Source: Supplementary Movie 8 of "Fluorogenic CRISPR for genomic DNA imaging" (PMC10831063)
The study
The authors build a CRISPR label for genomic loci in living human cells. A fluorescent protein carrying a degron (tDeg) is degraded unless it binds Pepper RNA hairpins in the guide RNA, which dCas9 carries to the chosen DNA.

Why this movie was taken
It extends their tests of Cas9-induced DNA double-strand breaks from Chromosome 3 to Chromosome 13. Human U2OS cells stably express truncated 53BP1-Apple (red), a reporter of double-strand breaks. Active Cas9 is targeted to the SPACA7 locus, about 82 kb from the imaged Chromosome 13 locus, which is labelled by fCRISPR with YPet-tDeg (yellow). The movie is a single-panel 3D view of confocal z-stacks inside a grid box, opening with a title card; hours are printed at lower left (1.5 h in the last frame). The viewing angle changes, so apparent movement may be rotation of the view. The interval and scale for this movie are not given in the text available; the related Chromosome 3 movies used 0.5 h intervals.

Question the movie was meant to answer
How does the 53BP1 signal behave over time relative to the labelled Chromosome 13 loci when Cas9 targets DNA nearby?

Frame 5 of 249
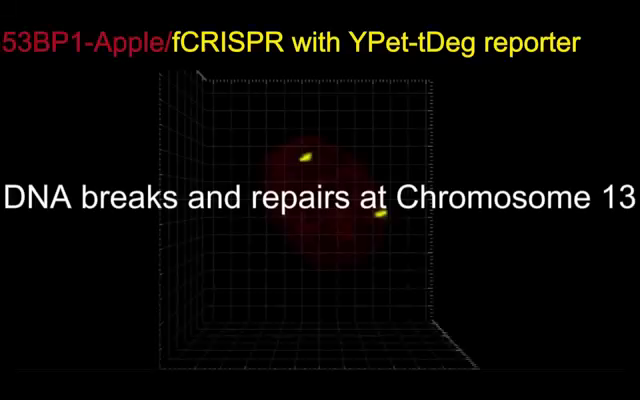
This U2OS nucleus is holding its 53BP1 reporter in reserve: truncated 53BP1-Apple is spread dimly through the nucleoplasm, filling out the nuclear shape, with no bright focus in view, although the title covers part of the nucleus. Against it stand two compact YPet-tDeg spots, most simply two copies of the Chromosome 13 locus. They stand out because YPet-tDeg escapes degradation only when bound to Pepper hairpins in the guide RNA, and dCas9 gathers many of those guides on the target DNA, while unbound reporter is destroyed. One copy appears near the nuclear edge, though a single viewing angle cannot establish that it lies at the envelope.

Active Cas9 is aimed at SPACA7, about 82 kb from the labelled site, so the spots mark the neighbourhood of the cut rather than the cut itself. In other work, a double-strand break activates ATM, which phosphorylates H2AX; RNF8 and RNF168 then ubiquitinate nearby chromatin, and 53BP1 binds that mark together with methylated histone H4, spreading over kilobases to megabases. A break here should therefore draw the diffuse pool into a focus beside a locus, and repair should disperse it. Neither copy shows such a focus yet, so either cutting has not happened or 53BP1 has not accumulated detectably.

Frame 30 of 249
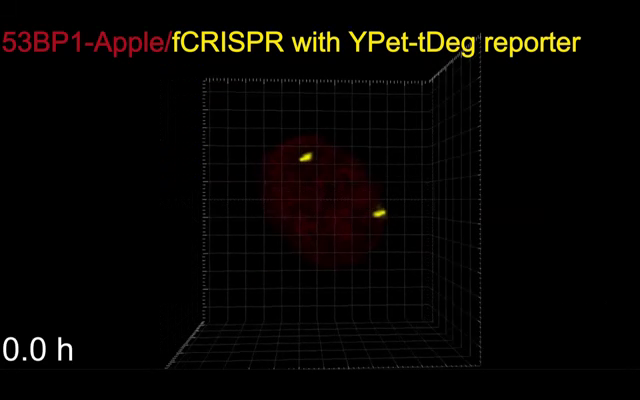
The nucleus is at its 0.0 h baseline, and the 53BP1 reporter has not gathered at either Chromosome 13 copy. With the title gone, the part of the nucleus it had hidden also shows no bright focus, so the reporter pool appears to be uncommitted throughout. Truncated 53BP1-Apple is mildly mottled rather than even. The dimmer patches are probably nucleoli or regions where the reporter binds chromatin less, and nothing in the texture is compact enough to suggest a repair focus.

Both YPet-tDeg spots persist in the same places within the nucleus, as expected if this is still one time point seen from a slightly turned angle, so it says nothing about locus mobility. The lack of a focus does not prove the DNA is intact: SPACA7 could be uncut, just cut, or already rejoined without detectable 53BP1 build-up. A focus appearing later beside one spot would point to a new response at that copy.

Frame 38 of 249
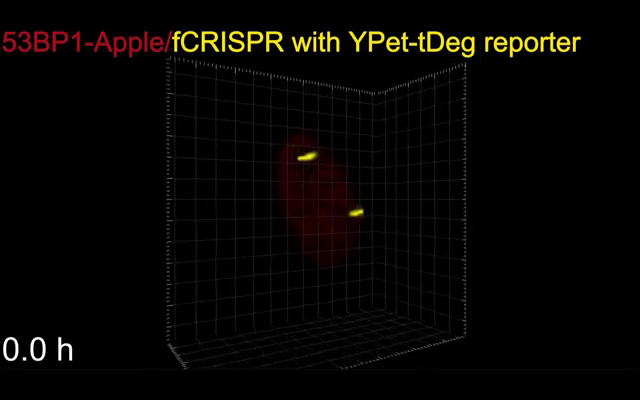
The nucleus shows no biological change here: the clock still reads 0.0 h and the same volume is being turned, so its narrowing is a flattened, adherent-cell nucleus seen more nearly edge-on, not shrinkage. The turn does strengthen the baseline. 53BP1-Apple stays diffuse from the oblique angle too, with no compact focus emerging from in front of or behind either Chromosome 13 copy, so a repair focus hidden by the first line of sight is less likely.

The copy near the nuclear edge remains at the rim as the view changes, which makes a peripheral position more plausible, though there is no lamina marker to show contact with the envelope. In other human cells, gene-poor chromosomes such as 13 often lie toward the periphery. Both YPet-tDeg spots look longer from this side, most likely because confocal blur is greater in depth, so this is not evidence of chromatin stretching or separating sister loci.

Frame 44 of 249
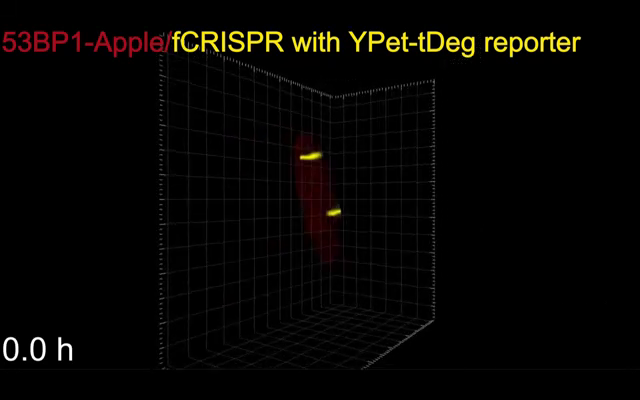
The nucleus is still at 0.0 h and shows no new response to Cas9. Seen almost edge-on, it is a thin slab, the flattened shape expected of a spread U2OS cell. Truncated 53BP1-Apple remains dim and diffuse through that thickness, with no compact accumulation beside either Chromosome 13 copy. The slightly stronger signal along the slab is probably just more nucleoplasm lined up in the line of sight, not recruitment to damage.

The YPet-tDeg spots now span much of the nucleus's apparent thickness and reach its edge or slightly beyond. Because both lengthen in the same direction, depth blur remains the best explanation, and it prevents us from telling whether either locus lies against the upper or lower nuclear surface. One spot stays larger, perhaps because it holds more bound guide RNA and reporter or unresolved sister loci; this view cannot distinguish these.

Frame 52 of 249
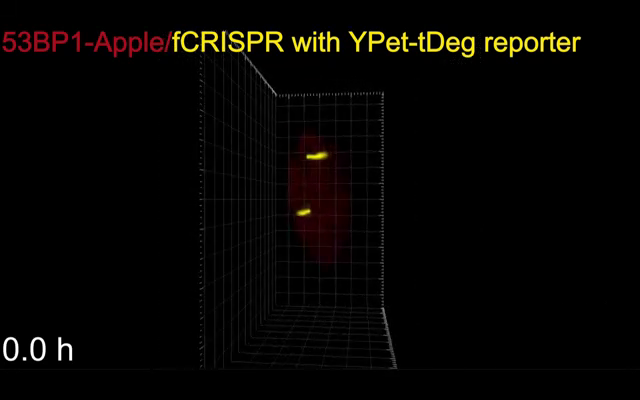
The nucleus is still in its 0.0 h state, with no sign of a break response at either Chromosome 13 copy. The view has swung through edge-on and now looks in from the other face, so the slab opens back into an oval. Truncated 53BP1-Apple stays dim and diffuse from this side too, with no compact focus beside either locus or elsewhere. A bright focus hidden behind a YPet-tDeg spot is now unlikely, although a faint one could still go undetected.

The smaller-spot copy switches from one side of the nucleus to the other, as a fixed off-centre locus must when the nucleus is seen from its opposite face; chromatin did not move. It again lies near the rim, which supports a peripheral position in the plane of the flattened nucleus. The other copy sits toward one end of the nucleus. Both spots remain elongated in parallel, still best explained by depth blur.

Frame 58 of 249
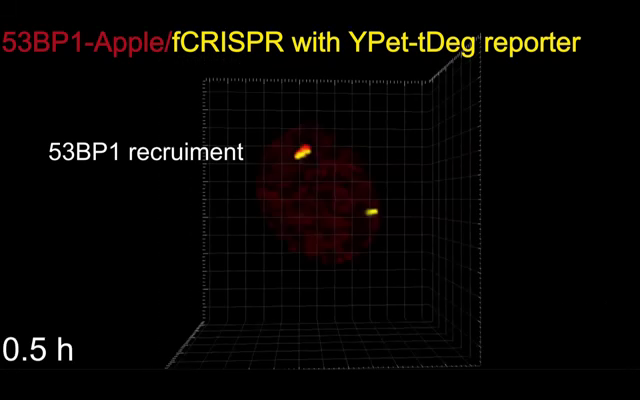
The nucleus has begun a break response at one Chromosome 13 copy. By 0.5 h, truncated 53BP1-Apple has gathered into a compact focus pressed against the larger YPet-tDeg spot, where no focus was seen from any angle at 0.0 h. It is the only bright focus and sits at a targeted chromosome, so Cas9 has probably cut SPACA7 there; a spontaneous break landing there by chance is possible but less likely. The focus overlaps the locus but is slightly offset, plausible if 53BP1 coats chromatin around a cut 82 kb away, though viewing angle or channel misalignment could contribute.

The smaller, peripheral copy has no focus. Each copy is cut independently, so this one may be uncut, or cut and rejoined between time points. Most of the reporter remains diffuse, so one focus draws on only a small part of the pool. Recruitment occurred within the half hour, but its exact onset was not captured.

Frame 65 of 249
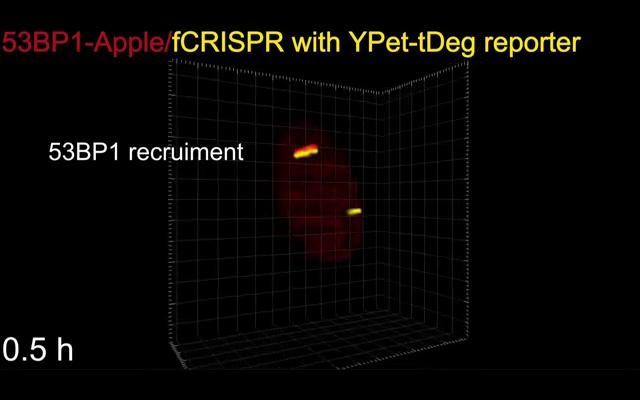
The nucleus is holding the same 0.5 h break response, and the turning view shows that it really belongs to the larger Chromosome 13 copy. A 53BP1-Apple focus merely in front of or behind that locus would slide away from it as the nucleus narrows toward edge-on. Instead, the two stay side by side, so repair chromatin and locus are neighbours in depth as well. The slight sideways offset also persists, making viewing angle a weaker explanation for it. 53BP1 probably coats damaged chromatin beside the labelled repeat, though channel misalignment is still possible.

The focus and both YPet-tDeg spots lengthen in parallel, as depth blur predicts, so this is not 53BP1 spreading along the chromosome. The peripheral copy shows no focus from this side either, making a hidden response there less likely and supporting a response at only one copy so far.

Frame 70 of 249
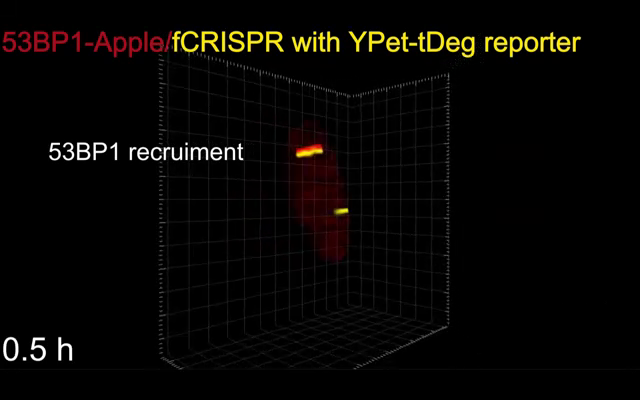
The nucleus shows no further biological change. The clock still reads 0.5 h and the same volume is turning toward edge-on, so the break response remains a single 53BP1-Apple focus at the larger Chromosome 13 copy. Seen closer to edge-on, the focus and its YPet-tDeg spot run side by side with their ends nearly level. Both ends look cut off rather than fading, as though the signals fill the rendered depth, so their level ends do not prove a shared depth. The better evidence is that the two do not slide apart as the view turns, which fits 53BP1 loading onto chromatin next to the labelled site.

The offset between them lies roughly along the axis of rotation. It is therefore a real separation of the two signals rather than an effect of viewing angle, but the turn cannot tell displaced repair chromatin from channel misregistration. The peripheral copy still has no focus, while the rest of the reporter stays dim and diffuse. Whether the focus grows, persists or disperses needs the next time point.

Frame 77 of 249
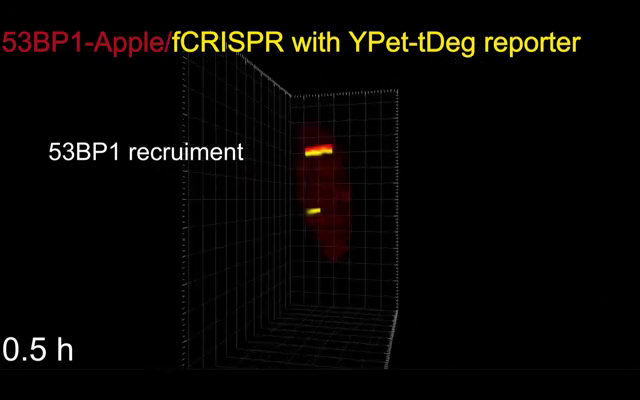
The nucleus is unchanged at 0.5 h: the view has passed through edge-on and now opens onto the opposite face, where the break response is still a single 53BP1-Apple focus beside the larger Chromosome 13 copy. The focus and its YPet-tDeg spot turn together through the narrowest view without separating in depth, so they are close neighbours within the limits of axial blur.

The peripheral copy crosses to the other side of the nucleus, as a fixed off-centre locus must, and no focus emerges from behind it. That makes an uncut or already rejoined copy more likely than a hidden response, though weak recruitment could be missed.

No other bright focus appears elsewhere. U2OS cells often form spontaneous 53BP1 foci, for example from replication stress, so this otherwise quiet nucleus strengthens the case for local Cas9 cutting over general damage, without proving it.

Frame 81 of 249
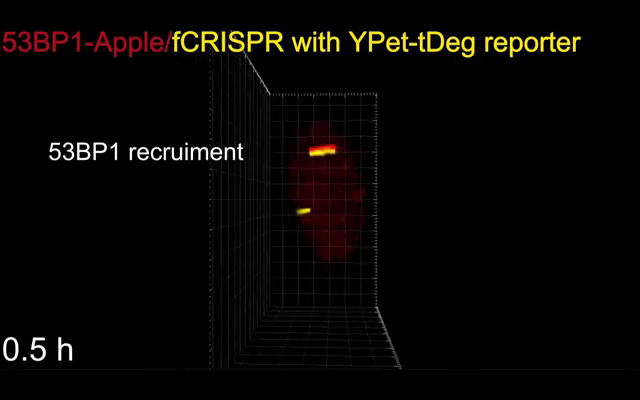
The nucleus is still at 0.5 h, with its break response concentrated at the larger Chromosome 13 copy; its broadening is the same flattened volume opening toward face-on. The 53BP1-Apple focus and YPet-tDeg spot keep their side-by-side contact, while the other copy moves out to the nuclear rim and still lacks a focus.

The turn also brings out a faint, small 53BP1-Apple patch at the opposite rim, away from both labelled loci. It stays with the nucleus as the view turns, so it is probably real structure: perhaps a weak spontaneous focus, an off-target cut, or just a small bulge of reporter-filled nucleoplasm. It reaches only about 1.7 times the typical nucleoplasmic signal, no more than the strongest mottling seen before any break response, so ordinary unevenness of the reporter is the simplest reading. The focus at the locus is far brighter, and strong recruitment remains confined to one targeted copy.

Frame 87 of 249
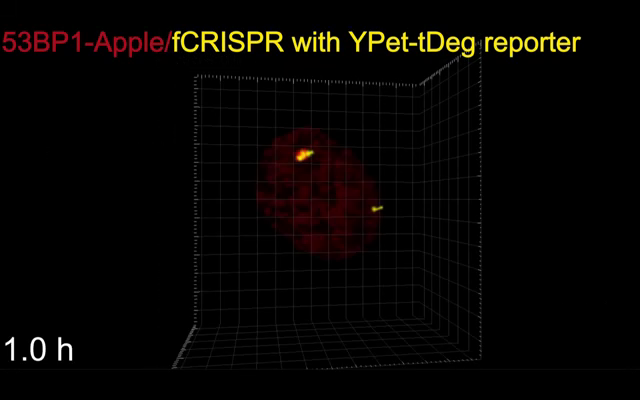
The nucleus is sustaining its break response at the larger Chromosome 13 copy. At 1.0 h, a compact 53BP1-Apple focus still touches that YPet-tDeg spot, so the damaged chromatin has either stayed unresolved for about half an hour or been rejoined and cut again. Cas9 can recut a faithfully repaired site until an indel destroys its target, so persistence alone does not show one slow repair event.

Focus and locus now overlap much more closely than at 0.5 h. The old gap lay along the rotation axis, where turning cannot hide it, so the two signals really have changed position relative to each other; probably the repair domain or the locus rearranged within the half hour. A fixed channel offset would not have shrunk. How much 53BP1 is bound cannot be read where the two signals blend.

The peripheral copy still has no focus, so the two copies remain out of step. Its YPet-tDeg spot is clearly smaller and dimmer than before. That may mean fewer bound reporters, but a locus shifted between widely spaced focal planes would look the same. The faint rim patch no longer stands out from the mottled nucleoplasm, and most of the reporter remains diffuse.

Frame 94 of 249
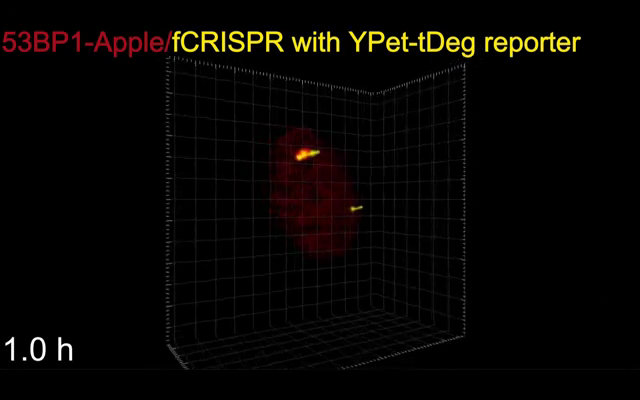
The nucleus shows no new biology here: the clock stays at 1.0 h while the same volume turns toward edge-on, and the break response remains confined to the larger Chromosome 13 copy. The 53BP1-Apple focus stays on that YPet-tDeg spot as the nucleus narrows, so their close overlap at 1.0 h is not just a chance alignment in one line of sight.

The turn does show that the overlap is uneven. 53BP1 covers the broad end of the locus signal, while a thin tail of YPet-tDeg projects beyond it. The peripheral copy has a similar head and tail without any focus, so the tail is probably depth blur or a second focal plane rather than labelled chromatin pulled out of the repair domain. The gap seen at 0.5 h stays small through the turn. The damaged chromatin has therefore probably shifted relative to the locus, though strong overlap could exaggerate how far. The peripheral copy still recruits no visible 53BP1.

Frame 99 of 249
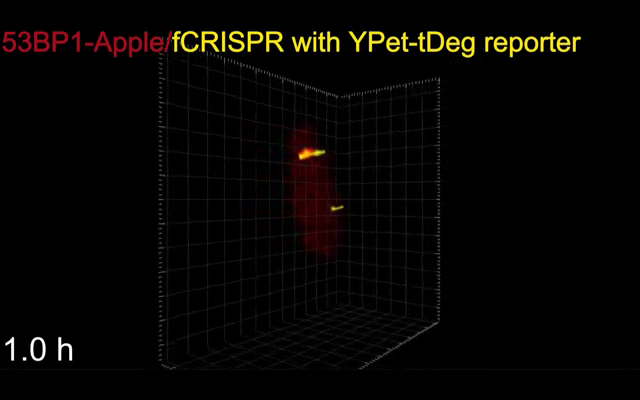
The nucleus shows no new response at 1.0 h: the same volume keeps turning toward edge-on, with 53BP1-Apple still concentrated at the larger Chromosome 13 copy and none visible at the peripheral one. Focus and locus stay together as the nuclear slab narrows, so their overlap now holds along depth too, within axial blur. A little 53BP1 fringes the YPet-tDeg signal along one side, as might be expected if the repair domain covers more chromatin than the labelled site, though a small channel offset would look similar.

At both copies the thin end of YPet-tDeg points the same way, which favours an optical cause, and the larger copy's tail passes the edge of the nucleoplasm, where chromatin should not extend. That tail is not simply a fading edge, however: it swells again to about the brightness of the head, yet carries almost no 53BP1. Because 53BP1 is intense at the head, its absence from the tail is unlikely to be a display limit. The repair domain may lie toward one face of the nucleus, or the two reporters may have been sampled at slightly different depths. Neither marks the tail as undamaged chromatin.

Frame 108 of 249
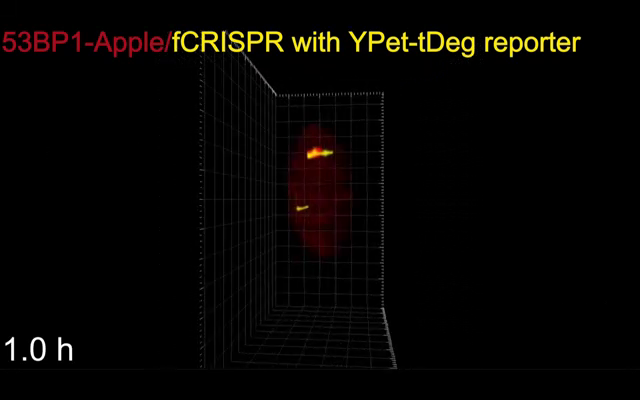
The nucleus is still at 1.0 h, and its break response remains restricted to the larger Chromosome 13 copy. As the view passes through edge-on and opens onto the opposite face, the 53BP1-Apple focus stays on the broad part of that YPet-tDeg signal without sliding away, so repair chromatin and locus are neighbours from this side too. The 53BP1 fringe still faces the nearer end of the nucleus, but that direction follows the rotation axis, so a small channel offset remains possible.

The peripheral copy crosses the nucleus with the turn and reveals no hidden focus, strengthening the case that the two copies are responding out of step.

Edge-on, the peripheral copy's tail lies mostly within the nuclear slab and only the larger copy's clearly overshoots it. Depth blur or coarse depth sampling still best explains their shared direction.

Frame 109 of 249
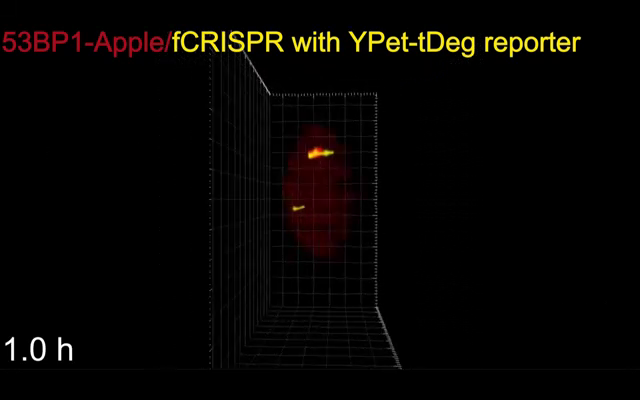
The nucleus shows no new biology at 1.0 h. The same volume turns by a small step and broadens slightly, and the break response stays at the larger Chromosome 13 copy, with none visible at the peripheral one.

From this face, 53BP1-Apple stands out most partway along the larger locus's drawn-out signal, at the narrow waist where YPet-tDeg is weakest and hides it least. It also fills the broad end, where the two reporters blend, and is lacking only from the thin tail. The repair domain therefore still overlaps the broad part of the locus, as it did from the other face. Because that long axis is mostly depth blur, this does not show a damaged stretch beside undamaged DNA.

Whether this domain is being maintained by an unrepaired end or by repeated cutting cannot be judged until the next time point.

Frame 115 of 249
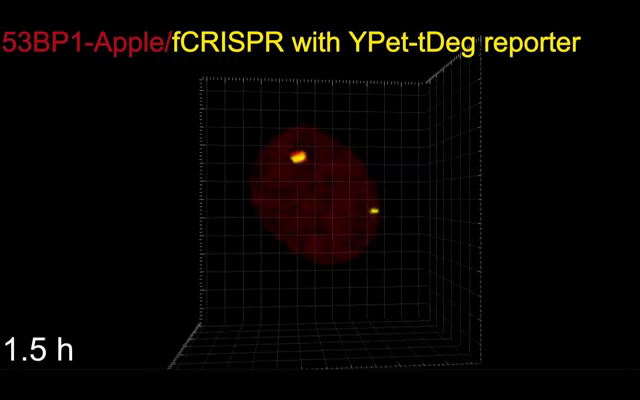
The nucleus is still responding to damage at the larger Chromosome 13 copy at 1.5 h, about an hour after the focus was first seen. Truncated 53BP1-Apple stands clear as a rim along one side of the YPet-tDeg spot and at an adjacent corner, and blends into the locus itself. The area where it exceeds YPet-tDeg is about the same as at 0.5 and 1.0 h from similar views, so this face gives no sign that the repair domain has shrunk. Lasting recruitment fits either a slowly repaired break or repeated cutting. The gap between the two signals has widened again since 1.0 h, so repair chromatin and locus are probably still shifting relative to each other.

The peripheral copy, at the nuclear rim, still has no visible focus, so the two copies have differed at every break-response time point sampled so far. Cas9 may be less able to cut this copy, perhaps because of its chromatin, but brief repair between samples remains possible.

Diffuse 53BP1 looks brighter across the nucleus than at 1.0 h. This could be more reporter or different display scaling, and no new focus accompanies it. Both YPet-tDeg spots look compact again from this face, supporting depth blur as the source of their earlier tails.

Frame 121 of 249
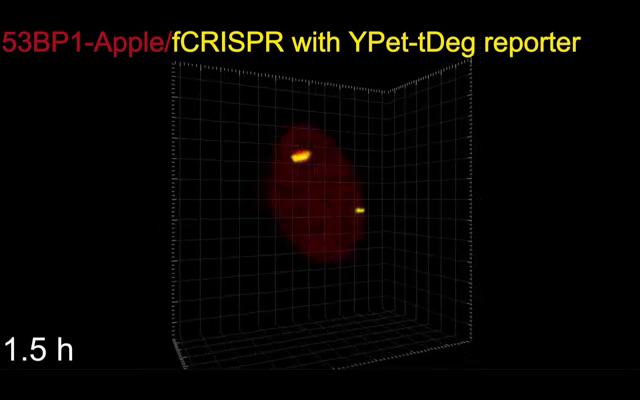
The nucleus shows no new biology: the clock stays at 1.5 h while the same volume turns toward edge-on, and the break response remains at the larger Chromosome 13 copy. The turn tests whether any 53BP1-Apple was tucked away behind that locus. No separate focus slides out sideways as the nucleus narrows, so the repair domain most likely overlaps the locus, with strong YPet-tDeg masking part of it, though the turn is only partial.

The 53BP1 rim lies toward the nearer end of the nucleus, the same side as the fringe at 0.5 and 1.0 h. The size of that displacement has changed between time points, which a constant channel offset would not do. It therefore probably reflects, at least in part, damaged chromatin lying beside the labelled site, although masking by YPet-tDeg can shift its apparent centre.

The peripheral copy stays at the nuclear edge without a visible focus.

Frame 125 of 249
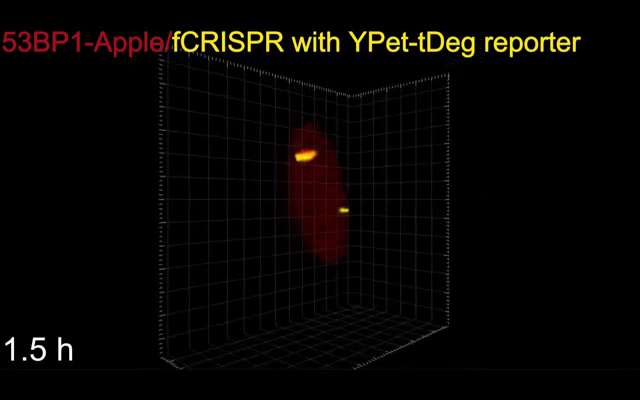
The nucleus shows no new biology at 1.5 h. The same volume keeps turning toward edge-on, and the break response remains at the larger Chromosome 13 copy. 53BP1-Apple still fringes one side of that locus and now blends more broadly into the YPet-tDeg signal, especially toward one end, without any separate focus sliding out. With the nucleus much narrower, this favours a repair domain that overlaps the locus in depth and was partly masked face-on. How much 53BP1 is bound cannot be read from blended signal, so partial dispersal remains possible.

The damaged chromatin has therefore probably kept recruiting 53BP1 for at least an hour, through slow repair or repeated cutting. The peripheral copy stays at the nuclear edge with no 53BP1 emerging beside it, so the two copies remain out of step.

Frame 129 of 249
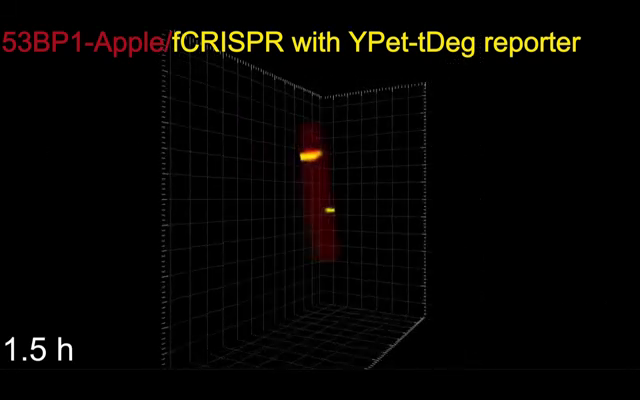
The nucleus shows no new biology at 1.5 h. The same volume turns almost edge-on, and the break response stays at the larger Chromosome 13 copy. This near-side view is the strictest depth check at this time point: no separate 53BP1-Apple focus emerges in front of or behind the locus, so the damaged chromatin still lies against the labelled site, within axial blur.

53BP1 is not even along the locus's drawn-out signal. It fringes one side and stands out most toward one face of the nuclear slab, while YPet-tDeg dominates at the other end, where it may simply mask 53BP1. At 1.0 h the end now rich in 53BP1 was the YPet-tDeg tail that lacked it. A fixed axial offset between channels would not switch in this way, so the domain or the locus has probably shifted in depth, or fallen differently across widely spaced focal planes.

The peripheral copy still has no visible focus from this angle. Whether the larger copy's response is fading remains unresolved, because strong YPet-tDeg overlaps it.

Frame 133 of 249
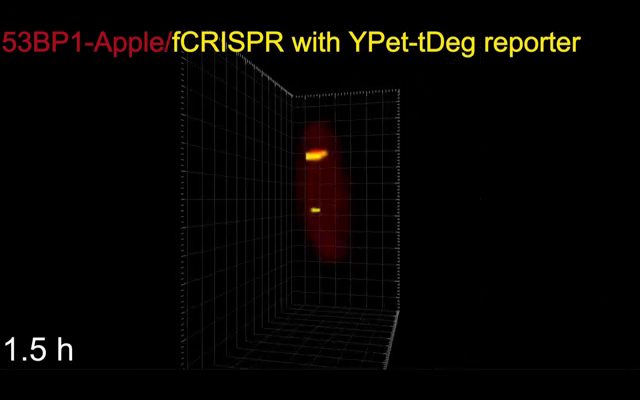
The nucleus shows no new biology at 1.5 h: the same flattened volume turns through edge-on and begins to open onto its opposite face, with the break response still at the larger Chromosome 13 copy. 53BP1-Apple fringes the same side of that locus and stays clearest toward the same end of its drawn-out signal, without separating as the angle changes. Repair chromatin and locus are therefore close neighbours from this face too. The turn itself cannot exclude a channel offset along the rotation axis, but the gap's change since 1.0 h makes a fixed offset an incomplete explanation.

The peripheral copy crosses the nuclear outline, as a fixed off-centre locus must, and uncovers no focus on its way. A response hidden behind it is now less likely, leaving an uncut copy, one rejoined between samples, or recruitment too weak to see. Its depth blur is much shorter than the larger copy's, probably because it holds less bound YPet-tDeg and less of its blur reaches visible brightness.

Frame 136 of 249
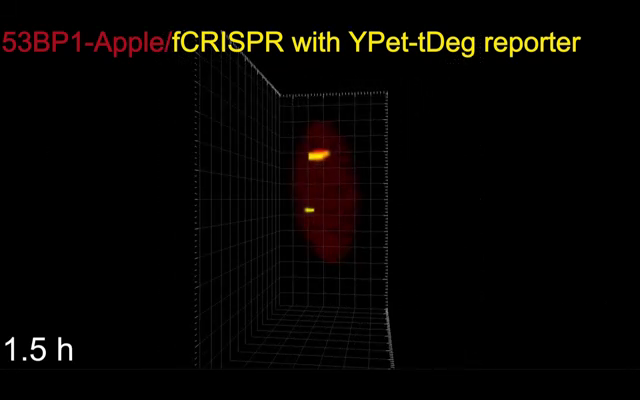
The nucleus shows no new biology at 1.5 h. The same flattened volume opens further onto its opposite face, and the break response stays at the larger Chromosome 13 copy. 53BP1-Apple keeps its place along one side and toward one end of that locus, so the damaged chromatin remains its close neighbour, and the broader view reveals no second bright focus in the nucleoplasm. The peripheral copy moves out to the nuclear rim with the turn and still has no visible 53BP1.

The YPet-tDeg-dominated end of the larger locus finishes abruptly and squarely, while the 53BP1-rich end tapers. The same end was already square at 0.0 h and has stayed so since, so it reflects a limit of the depth rendering, perhaps the edge of the sampled stack, rather than chromatin. The locus's depth may therefore be incompletely sampled, and the position of the repair domain in depth cannot be placed firmly.

